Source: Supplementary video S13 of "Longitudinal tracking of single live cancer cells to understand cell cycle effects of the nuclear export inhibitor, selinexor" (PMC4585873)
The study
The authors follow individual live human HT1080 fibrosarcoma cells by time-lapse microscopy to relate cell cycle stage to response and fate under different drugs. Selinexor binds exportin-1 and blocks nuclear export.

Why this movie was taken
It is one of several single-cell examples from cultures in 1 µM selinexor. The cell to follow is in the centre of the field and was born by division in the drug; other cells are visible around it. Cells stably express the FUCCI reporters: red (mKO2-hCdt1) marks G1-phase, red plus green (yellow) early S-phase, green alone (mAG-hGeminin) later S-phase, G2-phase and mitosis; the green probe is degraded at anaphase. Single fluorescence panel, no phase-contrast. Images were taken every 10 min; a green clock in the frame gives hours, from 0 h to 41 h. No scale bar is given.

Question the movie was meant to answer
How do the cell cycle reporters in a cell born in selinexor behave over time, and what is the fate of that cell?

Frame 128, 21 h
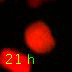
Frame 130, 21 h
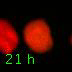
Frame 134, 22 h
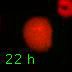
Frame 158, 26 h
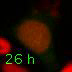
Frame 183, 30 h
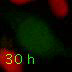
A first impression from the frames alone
The two reporter-controlling ligases appear uncoupled: geminin appears at 18 to 19 h, but total nuclear Cdt1 holds until about 24 h and is lost only by 30 h. Frames: weak geminin joins strong Cdt1, both then hardly advance from 21 to 24 h, and Cdt1 falls only afterwards, giving about 11 h of overlap against about 2 h in the study's untreated example. Knowledge: geminin persistence needs APC/C-Cdh1 to be restrained, while Cdt1 loss needs SCF-Skp2. Inference: the cell may have crossed the APC/C switch but paused for hours before SCF-Skp2 became effective, an intermediate G1/S state. Retained p21 or weak CDK2 activity could produce it. Saturated Cdt1 before about 21 h may hide earlier change.

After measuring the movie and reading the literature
Slow red-to-green cell-cycle switch in drug
In the two selinexor-treated cells we could measure, the red G1 reporter began to be lost 4 to 5 hours after the green S-phase reporter appeared, against about 1 hour in three cells without selinexor; the paper already plots this cell, and slow S-phase entry explains it without two degradation systems coming apart, though no replication marker tests this.

What cannot be tested comes first. The movies carry no replication marker, CDK2 sensor or p21 readout, and red is clipped in about 15% of nuclear pixels at 18-20 h. Neither ligase is measured.

The cell was born in selinexor, filled slowly with the red G1 probe, turned green and died. Green appears at 18-18.5 h, stops accumulating from 21.8 to 24.6 h, then resumes. Red is gone by about 30 h. Mean red falls from about 20.3 h, but the nucleus is swelling; total red stays within roughly 10-15% of its clipped peak until about 23.3 h and then falls fast. The first reader's 'total Cdt1 holds until about 24 h' is therefore roughly right for total signal and wrong for concentration.

I compared five cells with one rule. Total red drops below 90% of its peak 4.0 h after green onset in S13 and 5.0 h in S16, both in selinexor, but 0.9-1.2 h in the untreated, inactive-compound and RO-3306 cells. That is 2 of 2 against 0 of 3, and it supports the reader's timing. The contrast of 11 h against 2 h is less secure: overlap is 7.0 h in RO-3306, and the paper gives 6-8 h as a normal yellow period.

A longer gap need not mean uncoupled ligases. The probe is hCdt1(30/120), which responds to SCF-Skp2, and SCF-Skp2 acts on CDT1 only from mid-S, whereas APC/C-Cdh1 is off near S start. A slow early S phase would widen the gap without any fault in order, and the etoposide trace, by eye, also keeps red for hours after green onset. I hold this reading at about 60%, as inference. A true pause after the APC/C switch, resembling the state described after CDK4/6 inhibition, is about 20%; the green standstill favours it but was seen in 1 cell and in neither of the 2 others with a long enough overlap. My earlier argument that both reporters restart together failed its test: the two breakpoints differ and swap order with the measure used.

The source paper plots this very cell in Fig. 4e, with the red fall, green step and loss at 30 h, and reports prolonged yellow states. What remains beyond it is a small, unreplicated lag comparison, worth a quantitative follow-up but not a finding about ligases.

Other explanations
1. A genuine G1/S pause (APC/C switched, SCF-Skp2 not yet effective; p21 or low CDK2), about 20%. For: lag 4-5 h in 2 of 2 selinexor cells against about 1 h in 3 of 3 others; green flat for 3 h; p21/p27 retention by selinexor (cited in source); PMC7576148 reports late entry, fluctuating CDK2 and APC/C inactivation before Rb inactivation under CDK4/6 inhibition. Against: green pause in 1 cell only; similar hold with etoposide by eye; no marker.

2. Display artefact accounts for most of the hold, about 10%. For: clipping until about 21 h; merged 8-bit movie; result depends on mean versus total. Against: S16 is unclipped (mean peak 68) and has the longer lag; Fig. 4e shows the same overlap and green step.

3. Continued probe synthesis or a large red store (about 20 h of accumulation in S13) slows net loss, about 10%. Plausible contributor; movies are scaled differently so it cannot be ranked. It does not explain the green pause.

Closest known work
- Nearest: PMC4585873 (opened; source): same cell and traces, prolonged yellow state reported. Left over: the lag comparison (2 selinexor cells against 3 others) and the 3-h green pause in one cell.
- PMC7614657 (opened, passages): CDT1 overlaps with fired origins for about 30 min; SCF-Skp2 acts on CDT1 only from mid-S, APC/C-Cdh1 off near S start. Ordinary reason for the gap; no selinexor.
- PMC7576148 (opened, passages): late entry after CDK4/6 inhibition, APC/C inactivation before Rb inactivation; closest known intermediate state; other drug and sensors.
- PMC11564245 (opened, passages): PIP-FUCCI marks G1/S and S/G2 more precisely than Cdt1(30-120).
- PMC8630071 and PMC4537003 (not opened, abstracts only): NUCKS1-SKP2-p21/p27 in S entry; SINE compounds, G1 arrest and nuclear CDKN1A.

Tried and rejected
- Joint restart of both reporters at 24.5 h as evidence of coupling: breakpoint test with block bootstrap does not support it; claim withdrawn.
- Total red flat until 24 h exactly: breakpoint is 23.3 h, about 10% below peak.
- Central aperture in phase-overlay movies: unusable, replaced by channel minus blue in a nuclear mask.
- Saturation: median and 25th percentile of nuclear red turn down at about 20.5-21 h like the mean.
- Focus as cause of green pause: sharpness steady.
- Overlap ranking under eight threshold pairs: S13 longest in all, S16 tying at one pair (7.2 h); S1 and S10 always shortest.
- Repeated frames: only frame 3, outside the window.
- S12 green bumps at frames 185-197: bright neighbour against the nucleus.
- In a check the S16 <50% values are invalid (level not reached inside the search window) and are not used.

